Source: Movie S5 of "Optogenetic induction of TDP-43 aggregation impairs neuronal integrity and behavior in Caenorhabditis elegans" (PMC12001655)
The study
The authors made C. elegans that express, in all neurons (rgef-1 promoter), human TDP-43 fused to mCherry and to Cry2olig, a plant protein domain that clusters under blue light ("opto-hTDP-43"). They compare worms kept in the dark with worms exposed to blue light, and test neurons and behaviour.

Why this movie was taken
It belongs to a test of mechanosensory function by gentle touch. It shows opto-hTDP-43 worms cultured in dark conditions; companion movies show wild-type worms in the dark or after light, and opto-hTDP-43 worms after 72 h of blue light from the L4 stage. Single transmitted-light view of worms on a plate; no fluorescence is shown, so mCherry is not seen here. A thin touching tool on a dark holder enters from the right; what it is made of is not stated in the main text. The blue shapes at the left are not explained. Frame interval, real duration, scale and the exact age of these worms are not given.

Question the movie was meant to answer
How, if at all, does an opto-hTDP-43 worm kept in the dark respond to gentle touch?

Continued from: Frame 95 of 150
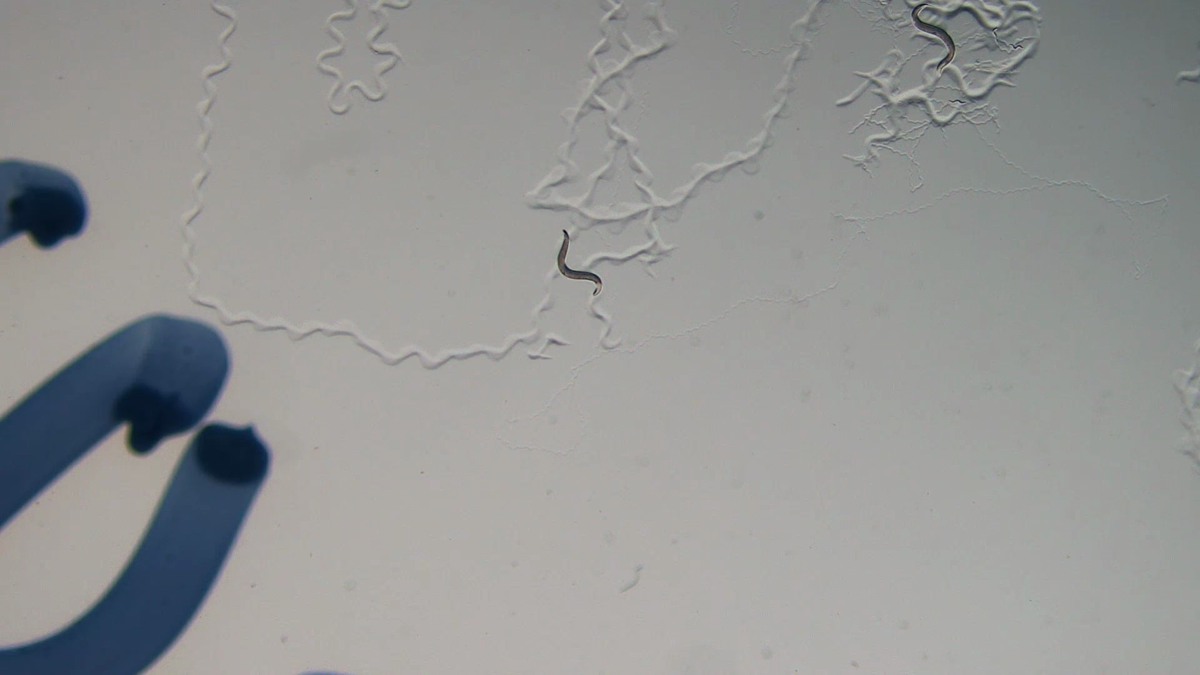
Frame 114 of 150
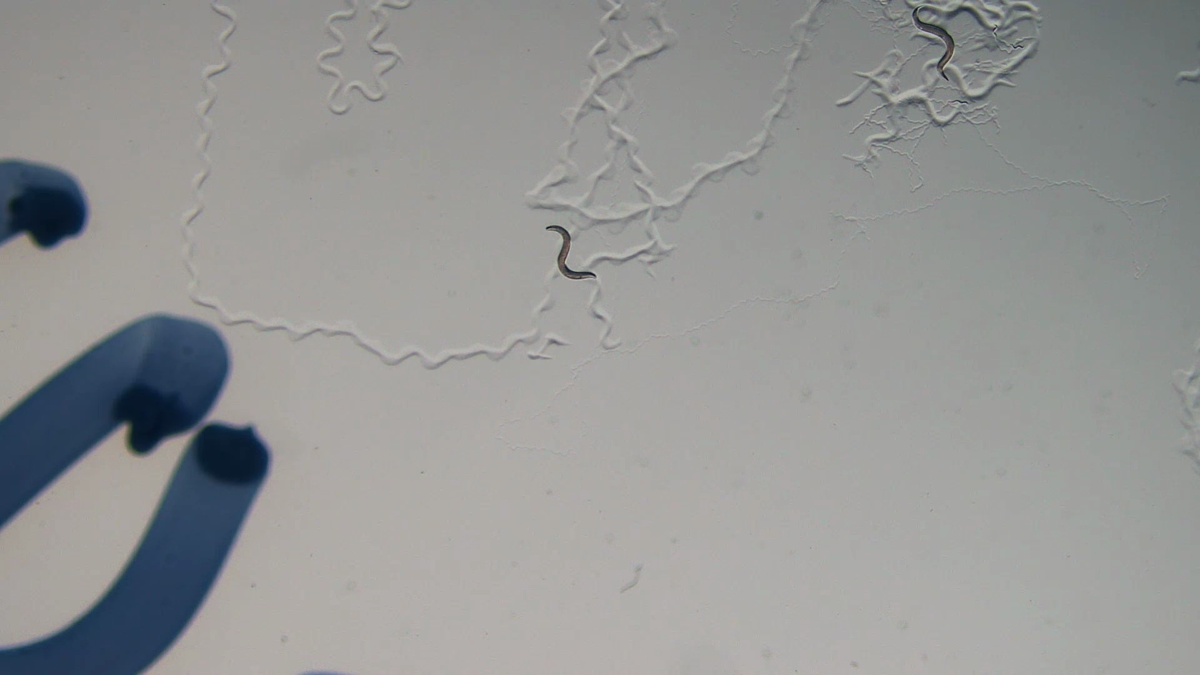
The targeted worm is completing another half-cycle of its backward wave, so its motor circuit still alternates from one side to the other well after the tool left. The slight flex seen earlier at the tail tip has deepened steadily into a full bend. The head has meanwhile drawn up by roughly a fifth of a body length and lost its hook, leaving the last curve as fresh groove.

The advance is slightly more than over the previous, equally long interval, with no pause or change of direction, so the easing noted then has not continued. The head trails through the body's own curves without visible side-to-side searching; in other work, tyramine released by RIM suppresses head movements during touch-evoked reversal (PMC3614513), but a track-bound head would look similar at this magnification. The tail tip now bends away from the older track it had reached, so that track is probably not guiding it, contrary to my earlier suggestion. The second worm is clearly crawling too, sliding forward by about a tenth of its length.

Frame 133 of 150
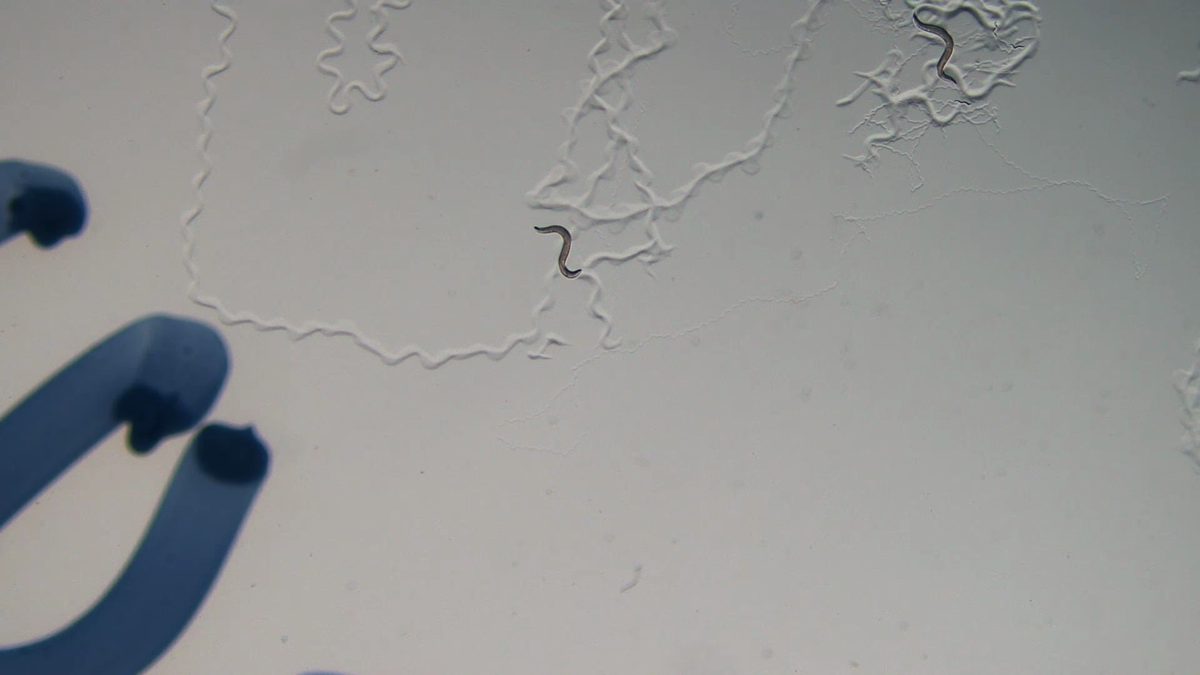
The targeted worm is still backing the same way, and the bend made at its tail in the last interval is now being passed forward along the body toward the head. The tail extends beyond that bend by about an eighth of a body length, while the bend stays nearly fixed on the plate. The head curls as it enters the last curve, leaving fresh groove beyond it. This tail-to-head propagation is what A-class motor neurons produce in other work, as a chain of phase-coupled oscillators under AVA control (PMC5780044).

The advance is only about two thirds of that in the previous, equally long interval, so the reversal is slowing, although there is no pause or sharp turn. Waning drive from AVA to the A-class motor neurons would explain this, as expected near the end of an evoked reversal; it is not visible directly. So long after the touch, the movement shows working locomotion better than it shows touch sensitivity. The second worm keeps creeping forward by several percent of its length.

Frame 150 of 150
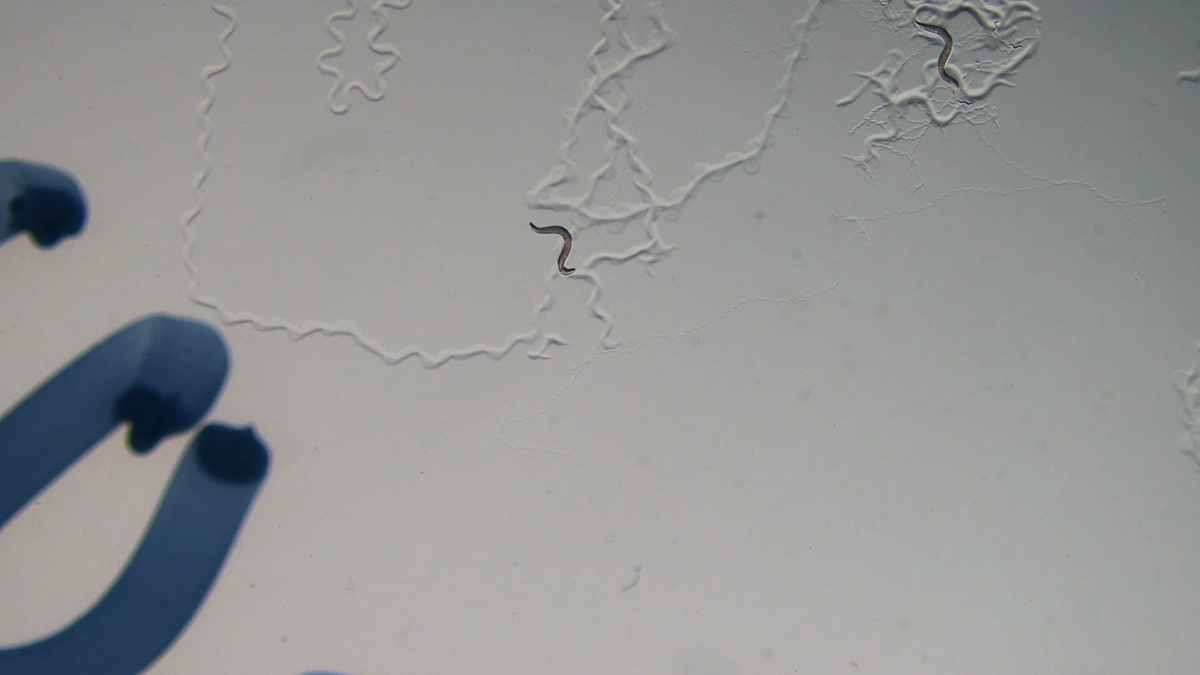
The targeted worm is still backing away from the touch site, but its reversal is slowing further. The tail gains less than a tenth of a body length, against about an eighth in the previous, only slightly longer interval, and the head flexes within the last curve as it draws a little further round it. Backward drive to the motor neurons is therefore probably still fading. The tail tip flexes slightly the opposite way, so side-to-side alternation continues. The second worm also creeps on by about 5% of its length.

Overall, this dark-kept worm changed from slow forward creeping to sustained backing within a few frames of a probable stroke to the head, and slid back about 1.2 body lengths with coordinated bends. That fits a working path from touch neurons to muscle while presumably carrying opto-hTDP-43. No deep turn into forward movement is seen before the movie ends. Head identity is inferred, recoil may have helped the first few frames, and a coincident spontaneous reversal remains possible in a single trial.

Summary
In C. elegans, other work shows that touch receptor neurons convert body indentation into electrical signals, command interneurons select forward or backward movement, and motor neurons bend the body wall muscles alternately. Pan-neuronal opto-hTDP-43 should be present at every neuronal step, presumably largely unclustered in the dark. The targeted worm was creeping slowly forward before touch (frames 1–11, about 3% of a body length). The tool's shaft lay across its probable head at frames 14–24, while the body slid a further 7% toward the tool. The movement flipped as the shaft slipped off: by frame 27 the body was sliding back, and by frame 42 it lay well behind its starting position. It kept backing after the tool lifted away (frames 46–57), propagated full bends from tail to head (frames 57–114), and slowed from about frame 114 to 150. It backed about 1.2 body lengths in all. The bends stayed nearly fixed on the plate while the body slid through them, which indicates coordinated muscle output. Real durations are unknown. The second adult crept forward throughout, covering about half a body length.

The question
The movie answers this for one trial: after a probable stroke to the head, the dark-kept opto-hTDP-43 worm reversed. Frames 11, 22, 26, 32, 42 and 150 show forward creeping, contact, the change of direction and the sustained backing. The response began within about three frames of the tool leaving the head and was not delayed. This fits a working ALM/AVM to AVD/AVA to A-class motor neuron path (PMC3614513, PMC5780044). In the companion movies, a wild-type dark worm backs away similarly from a tool laid across its head, at about 1.2% of a body length per frame, close to this worm's pace up to frame 76; the opto-hTDP-43 worm after 72 h of blue light is stroked but stays in place. Head identity is inferred from direction, groove and pale end. Some early return may be recoil, and a coincident spontaneous reversal is possible. Single worms cannot establish normal sensitivity; repeated scored touches are needed.

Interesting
The worm slid toward the tool while the shaft lay on it and reversed only as the shaft slipped off. Drag may have masked the start of the reversal, or the moving or releasing stimulus may have been the effective one, since touch receptor neurons respond to changes in force in other work. Confidence is high for the timing, low for the cause. A calibrated probe with timed video and calcium imaging of ALM and AVA would separate these.

The reversal kept a wild-type pace per frame at first but then faded, from roughly 1.3% to about 0.4% of a body length per frame, while the wild-type dark worm held its pace to the end of its movie. This could be normal variation, a weaker stimulus, plate texture or a mild effect of unclustered protein. Confidence in the fading is high, in any cause low. Many timed trials in wild-type, dark and Cry2olig-mCherry control worms would test it.

At least one small larva, about a fifth of adult length, moves among fine tracks beside the second worm, and other thin dark worms lie nearby. They are probably young offspring, perhaps of that worm, which would make it an egg-laying adult. Confidence is high that larvae are present, low to moderate for parentage. Isolating single worms to count eggs and larvae would test this.

